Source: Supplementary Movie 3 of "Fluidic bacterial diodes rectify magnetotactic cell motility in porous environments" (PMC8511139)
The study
The authors use a magnetic field to direct north-seeking Magnetococcus marinus (MC-1) to swim against a controlled flow in microfluidic channels made of wide pores joined by narrow throats. They track single cells and compare them with simulations.

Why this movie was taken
It is one of three movies of the corrugated channel at different flow speeds. The text links it to a maximum centerline flow speed of 350 µm/s, the fastest of the three, about 2.6 times the mean swimming speed (135 µm/s). Field 1.75 mT, aligned against the flow. Throats are 70 µm wide; the text gives a pore-to-throat width ratio of 5, though the frames look narrower, so the ratio is unsure. Phase contrast, 10×, unlabelled dilute cells; the small bright dots are presumably cells. Single panel, several pores stacked vertically. Recorded at 30 frames/s or more; playback speed, scale bar length and which end is upstream are not stated.

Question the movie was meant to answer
How do bacteria directed against the flow move through the pores and throats at this flow speed, and where are they found?

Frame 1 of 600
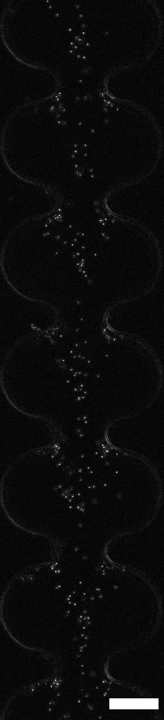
The system is a dilute suspension of *Magnetococcus marinus* MC-1 in a chain of wide pores joined by narrow throats. Each small round cell carries magnetite crystals in magnetosomes and is driven by flagella. In general, the external field turns the cell like a compass needle without pulling it along; the flagella supply the thrust, here directed upstream. Flow opposes this by carrying cells downstream and, where it is sheared, by rotating them away from the field. Since the same flow must squeeze through each throat, it should be fastest there, up to about 2.6 times the mean swimming speed, and slower in the pores. The experiment asks whether cells can advance under these conditions and where they collect.

The cells are already unevenly distributed. They form paired clusters on the wall shoulders where each throat opens into the pore below, and a loose column along the pore midline, while the lateral pockets are nearly empty. The midline column fits the focusing known for upstream-oriented swimmers, in which shear tilts them toward the axis. The shoulder clusters are probably cells swimming up into the wall beside the faster jet, which would put upstream at the top. A single frame cannot confirm direction, or whether clustered cells are motile or stuck.

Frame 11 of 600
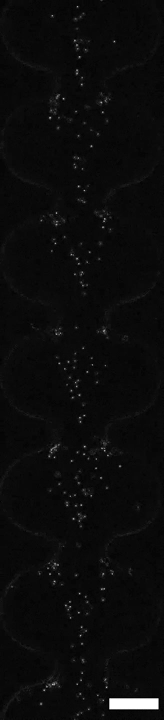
Flow is outcompeting swimming along the pore axis, but not at its edges. Cells in the throats are swept down into the next pore and fan slightly apart as the stream widens. They slow there, and those near the pore bottom draw back toward the midline before entering the next throat. Meanwhile an off-axis cell at the pore's side climbs slowly toward the shoulder. These opposite motions support upstream being at the top: in slower flow beside the jet, thrust probably exceeds drag.

The shoulder clusters persist, but are not simply stuck: their cells rearrange, and one appears to leave a cluster's inner edge and be carried down toward the axis. Probably the field keeps pressing cells into the wall until shear at the jet edge pulls some away. That suggests recirculation beside each shoulder, with cells carried down along the jet's edge and climbing farther out, though no cell has yet completed a loop. The midline column is a separate stream: its cells only move downstream, even if they still point upstream.

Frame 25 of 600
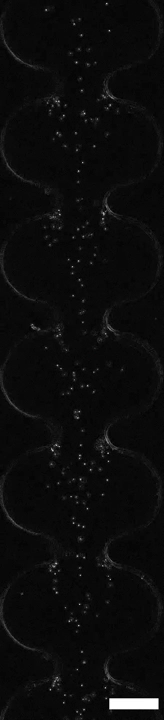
Each pore is sorting its cells by where thrust and drag balance. A cell arriving through a throat on the axis is carried down fast, then slows to roughly half its entry speed as the stream widens, and those lower in the pore draw together toward the next throat. Partway out from the axis, one cell barely moves along the channel, while another drifts downstream, stalls and slides outward. Farther out, cells climb, one of them steadily up to the edge of a shoulder cluster.

The stalled cells probably still swim upstream at about the local flow speed, since passive particles should keep drifting downstream. The outward slide looks like the turning point of the proposed loop, though no single cell has completed one. A neighbour at similar distance instead drifts inward and downstream, perhaps because it lies at a different depth, where flow differs.

I see no cell get up through a throat. The clusters persist, but out-of-focus cells make their turnover hard to judge.

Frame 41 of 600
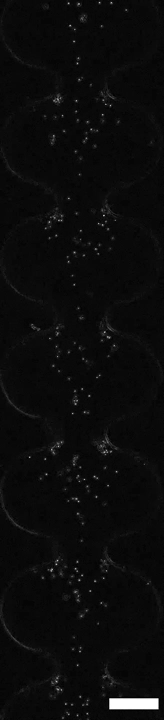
The cells are now showing both arms of the proposed circulation, and at the side thrust beats drag more clearly. Beside the axis, one nearly stalled cell below a shoulder slides outward and climbs faster as it goes, as expected if an upstream swimmer leaves the jet for slower flow. Another climbs into the lower edge of the shoulder cluster and stays, so that cluster is recruiting swimmers. In the first full pore, two cells slip from the inner edge of a cluster and are carried down beside the jet, so clusters also lose them.

On the axis, a compact group of several cells is carried down through a throat. Its cells shift places, so it is probably not a rigid clump. In the pore above, loosely spaced cells draw together into a similar group while drifting down about three times more slowly. Converging flow and shear-tilted swimming toward the axis could both gather them; magnetic or hydrodynamic attraction may help hold them together, but that is a guess.

No single cell has completed a loop or climbed through a throat.

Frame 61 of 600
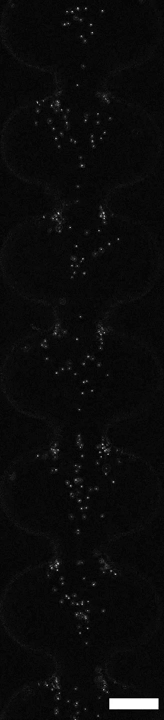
The cells are passing through a cycle of gathering, stringing out and loosening as flow accelerates and slows them. The group seen forming in the third full pore narrows into a short axial file and speeds up through the throat, while loose cells in the fifth pore draw together low on the axis. The compact group that had already passed a throat slows sharply in the widening pore, nearly stalls and spreads apart. Near-stalling suggests that these cells still swim upstream at close to the local flow speed. Their separation weakens the idea of firm attraction; converging and diverging flow, with swimming added, may be enough.

Off-axis cells still escape the jet. One slides outward and climbs to the wall just outside a shoulder cluster, and in the second full pore cells trail diagonally outward, the outermost rising slightly while those on the axis sink. In the first full pore, a cell that had slipped from a cluster's inner edge turns outward and climbs to the outer side of the same cluster, so the two arms belong to one circuit that this cell has nearly closed. No cell visibly climbs through a throat.

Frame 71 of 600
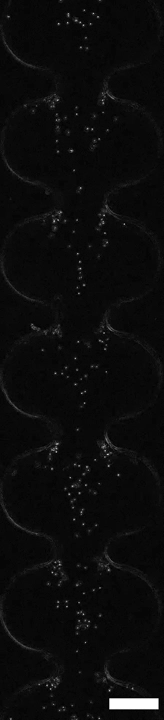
The shoulder clusters are now visibly losing cells as well as recruiting them. In the fourth full pore, a cell separates from the inner edge of one cluster and is carried downstream and slightly toward the axis, supporting the idea that the jet's edge peels cells off. Farther out, another cell climbs toward that cluster. Between them, one cell drifts down, slows and almost stops, as expected where thrust and drag nearly balance. In the first full pore the exchange closes: two cells that left a cluster's inner edge some 40 to 50 frames ago are now back beside its outer edge. The cluster is therefore part of a circulation, not a static heap.

In the second full pore, the mixed population sorts into two fates: axial cells draw into a single file that lengthens as its leaders accelerate toward the throat, while cells trailing outward climb to beneath the shoulder. Cells newly arrived in the fourth pore fan out, and two close neighbours lower down separate as one outruns the other. Flow gradients can therefore pull neighbours apart, so any attraction between them is probably weak. No cell climbs through a throat.

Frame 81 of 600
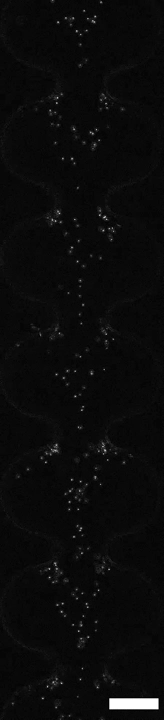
The fourth full pore holds some cells while releasing others. Cells entering near the axis slow and close up on a mid-pore group that barely drifts, while three cells ahead are drawn into the throat, opening a gap. This crowding fits upstream thrust nearly cancelling the slowed flow; it needs no attraction between cells. Beside the axis, one cell stays almost stationary along the channel throughout, and another, the one recently peeled from the shoulder cluster, slows almost to a stop. Farther out, cells below both shoulders keep climbing.

On the axis just below the throat, a defocused cell drifts several times more slowly than in-focus neighbours. It probably lies nearer the floor or ceiling, where flow is slower, supporting the earlier suggestion that depth helps set a cell's fate.

In the fifth pore, scattered cells become a wedge pointing downstream, as inner cells outrun those at the sides and the stream converges. The second pore's file is entering its throat. In the first pore, one of the returning cells merges back into its cluster. I see no upstream passage through a throat.

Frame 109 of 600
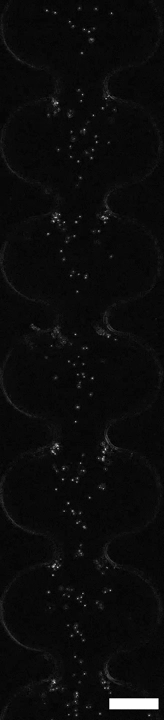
The cells are renewing each pore's population in waves: one batch leaves for the throat as another arrives and slows. In the fourth full pore the mid-pore group loosens as it drifts down, its leaders speeding up and closing on the axis, while a new batch enters fast and then spreads sideways. Beside the axis, two neighbouring cells slow almost to a stop and edge outward, so they probably have thrust nearly matching drag while the axial traffic passes them.

In the first full pore, two side-by-side cells barely move, then draw toward the midline and pass the throat at roughly three times their earlier speed. They stay about the same distance apart, as expected if they share one streamline neighbourhood; no binding is needed.

In the fourth pore, cells outside one shoulder climb to the wall and appear to slide along it toward the cluster; in the second, loose climbers gather into a tighter cluster. The shoulder thus probably funnels swimmers to the jet edge. In the fifth, a cell that had left a cluster's inner edge climbs back into the same cluster. I see no upstream throat passage.

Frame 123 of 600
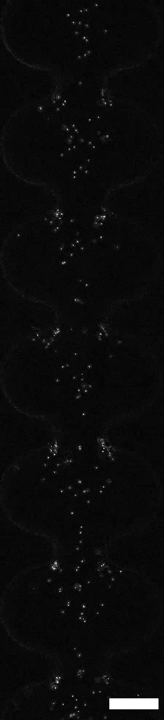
The cells now show the turn that links the two arms of the circulation. In the fourth full pore, one cell appears to slip from the lower edge of a shoulder cluster, slow, slide outward and climb again. This is a U-turn by one swimmer, though it has not yet rejoined the cluster. At the opposite shoulder, a cell leaves the inner edge and is carried downstream, slowing as it goes, while a climber outside it reaches the cluster's outer side. That climber is the same cell that was peeled from this cluster's inner edge about 60 frames earlier and then hung almost still beside the axis, so one swimmer has now gone all the way round. The clusters thus gain cells on their outer side and lose them toward the jet, partly by passing the same cells through again.

Lower down, two neighbours beside the axis part, one drifting down and the other creeping up, so they probably straddle the local balance of thrust and drag. A third stalled cell turns and climbs faster as it moves outward. Axial cells still lose: a close pair enters from the throat several times faster than cells in mid-pore drift. I see no upstream throat passage.

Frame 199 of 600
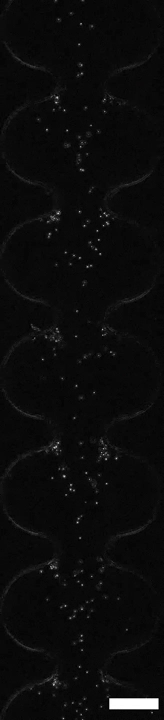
The shoulder populations hold steady while the axial stream thins. Every shoulder still holds its cluster and the lateral pockets stay nearly empty, but about a quarter fewer cells now ride the axis than at the start, probably because fewer arrive from upstream. In the fourth full pore, the close pair that entered on the axis slows to well under half its speed. Then cells crowd below the throat, many near the cluster edges, before thinning into oblique strings and a short file that leaves downstream. The cell seen leaving that pore's cluster on its inner edge sinks, turns outward and climbs back to the outer side, another complete circuit.

In the second full pore, off-axis cells line up from mid-pore toward one shoulder, probably climbers on the return arm. The third pore's axis thins markedly, yet its clusters remain, so the shoulders probably retain or recycle cells while the jet does not.

Outside one third-pore cluster, a patch on the wall has not moved since the first frame. It sits at the same spot in the slower-flow recordings, so it is a flaw in the wall or long-attached material, not swimmers gathered by this flow. I see no clear upstream throat passage.

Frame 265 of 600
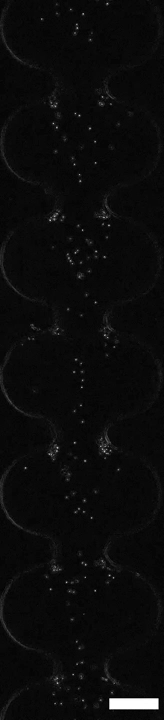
The pores are now holding and releasing cells differently. The second full pore keeps a crowd between its shoulders and mid-pore while only a few cells at a time leave along the axis. In the third, the cells once scattered off-axis become few, and a single axial file replaces them, drifting down slowly with its spacing largely intact. Arrivals probably close up as the flow slows, and those near the axis meet little sideways shear, so the file stays narrow as the pore widens.

In the fourth pore, oblique strings run from below the shoulders toward the axis, and the leading cells of one creep steadily downstream before the pattern loosens. Its shoulder clusters stay dense, replenished from their outer side. In the third pore, one cluster dwindles to a small knot of about half its cells and then partly refills, so cluster size fluctuates as members leave and return. Elsewhere the return is seen directly: in the first, second and fifth pores, single cells leave a cluster's inner edge, turn below it and climb back to its outer side. I see no upstream throat passage.

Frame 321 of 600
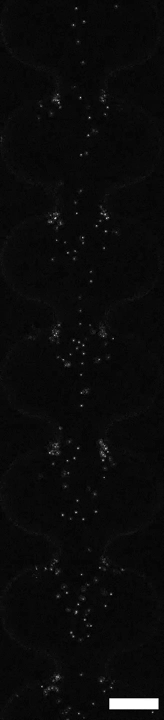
The second full pore releases the crowd it had been holding. The cells sink, taper into a file and pass the throat, and the nearly empty third pore refills below, where new arrivals crowd between the shoulders. The holding seen earlier was therefore a delay in downstream transport, not trapping.

The fifth pore shows how this delay arises. A batch enters, splits to either side of the axis and slows. A leader near the axis roughly doubles its speed as it nears the next throat, while a close pair behind it drifts steadily and turns inward. Cells farther out lag and form an oblique string that later bends toward the axis. That graded lag fits upstream thrust cancelling more of the weaker off-axis flow, though slower flow alone would also tilt the string.

In the first pore, cells strung below one shoulder appear to climb into its cluster. Clusters persist throughout, and I see no clear upstream throat passage.

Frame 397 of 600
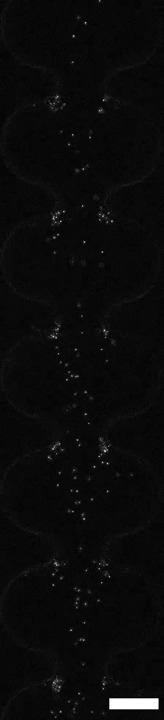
The cells are linking the return arm to the shoulder clusters. In the fifth full pore, one cell beside the axis drifts downstream, turns sharply outward, climbs quickly through the slower side flow, and then slides inward along the wall to the cluster. Its identity across the sharp turn is less sure than during the climb. This is a wide capture loop by a cell from the stream's edge; tighter circuits run inside it, as in the fourth pore, where a swimmer that left a cluster's inner edge is now back at its outer side. The inward slide supports the funnel idea: the field probably keeps the cell pointed upstream, so its thrust presses it along the sloping wall.

In the fourth pore, two off-axis neighbours part: one stays nearly stalled, while the other edges outward and climbs. Their small difference in position apparently decides between waiting and returning.

Axial transport continues downstream. The second pore's mid-pore cells thin through a loose file, while its clusters persist, and the third pore's cells stretch from below one shoulder toward the axis and next throat. I see no clear upstream throat passage.

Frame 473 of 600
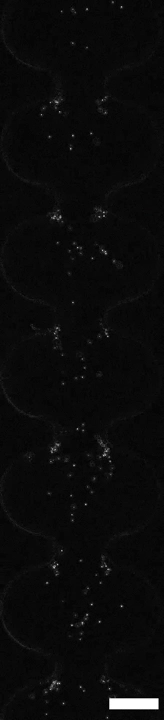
The cells are stalling in off-axis groups as well as singly. In the second full pore, a new crowd fans into a V below the shoulders. Much of its axial part thins, while a tight knot beside the axis stays at nearly the same level and edges outward, then trails into a short oblique string toward the side. These cells probably share the local balance of thrust and drag, and small differences in position then separate them.

In the fourth pore, the mid-pore cells leave and new arrivals spread between the shoulders. Many then form an arc from the axis toward one shoulder, whose cluster stretches upstream along the wall toward the throat. Slower near-wall flow may let swimmers creep up there, but I see none clearly get through. At the other shoulder, a cell that left the cluster's inner edge completes a circuit in about 60 frames, lingering at its turning point before it climbs back.

The fifth pore keeps a mid-pore group that changes from wedge to oblique string, whether the same cells or replacements. The third pore thins again, yet its clusters remain.

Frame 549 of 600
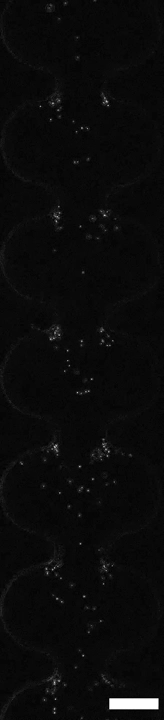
The second full pore splits its crowd between the two fates. The outer knot of the oblique string slides outward and appears to climb to beneath the shoulder, while cells nearer the axis sink, narrow into a file and leave through the throat. The axis is then nearly empty, while cells crowd loosely at that shoulder and the third pore refills. Position across the jet thus probably decides whether a stalled group returns or is lost.

In the fourth pore, two off-axis neighbours hold almost the same level while other cells change around them. Finally the outer one edges outward and upstream and the inner one slips slightly inward and down, supporting a fragile balance of thrust and drag, though their identity between samples is inferred.

The fourth pore's cluster that had stretched toward the throat shortens, stretches again and then spreads inward. Its upstream creep is therefore a fluctuation so far, not steady progress, and I see no clear upstream throat passage.

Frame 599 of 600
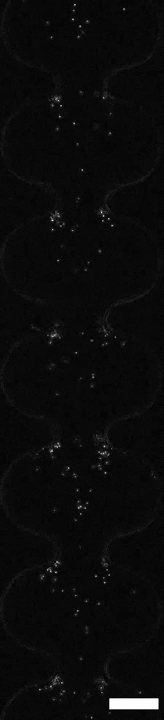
The cells in the fourth full pore now show the turn in unusually continuous form. One swimmer below a shoulder drifts downstream, slows, slides outward with almost no change in level, then climbs at increasing speed. A neighbour farther out was already climbing, also ever faster. Both fit upstream swimmers leaving the jet for weaker flow. In the second and third pores the whole circuit is seen: single cells leave a cluster's inner edge, turn below it and climb back to its outer side. Below the fourth pore's opposite shoulder, another cell drops, stalls and edges outward.

Near the axis the group tightens without needing attraction. Of two cells spaced along the channel, the later one enters faster but slows more, until it draws level with the leader. A third moves inward and roughly triples its speed toward the next throat.

The second pore's loose shoulder crowd thins, leaving a compact cluster. The movie ends with the shoulder clusters about as full as at the start, while the axial stream carries less than half as many cells. Swimmers recirculate at the sides and are lost downstream along the axis. I saw no clear upstream throat passage at this flow.

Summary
Each MC-1 cell appears to be held pointing upstream by the field (toward the top) while its flagella push against a flow that varies across the channel. Throughout, axial flow carried cells down through the throats, and in the wider pores they slowed to about a third of their throat speed and fanned out before drawing together again (frames 11-81). Beside the jet, thrust roughly matched drag and cells stalled. Farther out, thrust won, so cells climbed to the shoulders where each throat opens into the pore below and formed paired clusters. The clusters belong to circulations: cells peel off the inner edge, sink beside the jet, slide outward and climb back to the outer side. Single cells were followed round this circuit from frame 71 on, for example at 123, 199, 434 and 584, usually taking about 25-60 frames. The second pore held a crowd (265), released it (321), then split another between axial loss and return (473-549). Across the movie the axial stream fell to less than half its cell number while the clusters stayed about constant. Real time is uncertain; 600 frames would span about 20 s at 30 frames/s.

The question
At this flow speed, cells on the axis are carried downstream from pore to pore, while many off-axis cells stall, turn outward and circulate within their own pore. They are found mainly in shoulder clusters and in a central stream, and the lateral pockets stay nearly empty (frames 1, 61, 123, 321, 599). Of about 500 tracked throat crossings, all were downstream. Among arrivals whose fate could be followed, capture was rarer on the axis (9 of 102 within a tenth of the throat's half-width) than beyond a quarter of it (7 of 14), though many tracks ended before their fate was clear. Cell heading is inferred. In the paper's other two recordings of this channel, presumably Movies 1 and 2 at slower flow, cells climb through every throat in one and are held in loops just below the throats, with few crossings, in the other. This supports upstream being at the top.

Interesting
First, shoulder clusters keep about the same number of cells while the stream beside them more than halves. Field-driven swimming against curved walls may make a recycling site that slows washout. I am confident in the counts, less so about residence time, since cells are hard to follow inside a cluster. Tracking labelled cells, then switching off or reversing the field, would test this; non-motile cells should not gather there.

Second, stalled neighbours part, one returning while the other sinks or waits (123, 397, 549). A narrow boundary may decide fate, so small differences in speed or depth could sort the population. I am moderately sure. Three-dimensional tracking with measured flow and swimming speed would show whether starting position or speed predicts fate.

Third, the same channel shows upstream passage, trapping below throats, and here washout beside surviving circulation. Flow speed relative to swimming speed may set the regime, with faster cells still trapped when slower ones are lost. I am fairly sure the regimes differ, less sure that flow alone separates them. Sweeping the flow on one population of known speeds would show where each transition lies. The immobile patch outside one third-pore cluster lies at the same spot in all three recordings, so it is not a product of this flow.

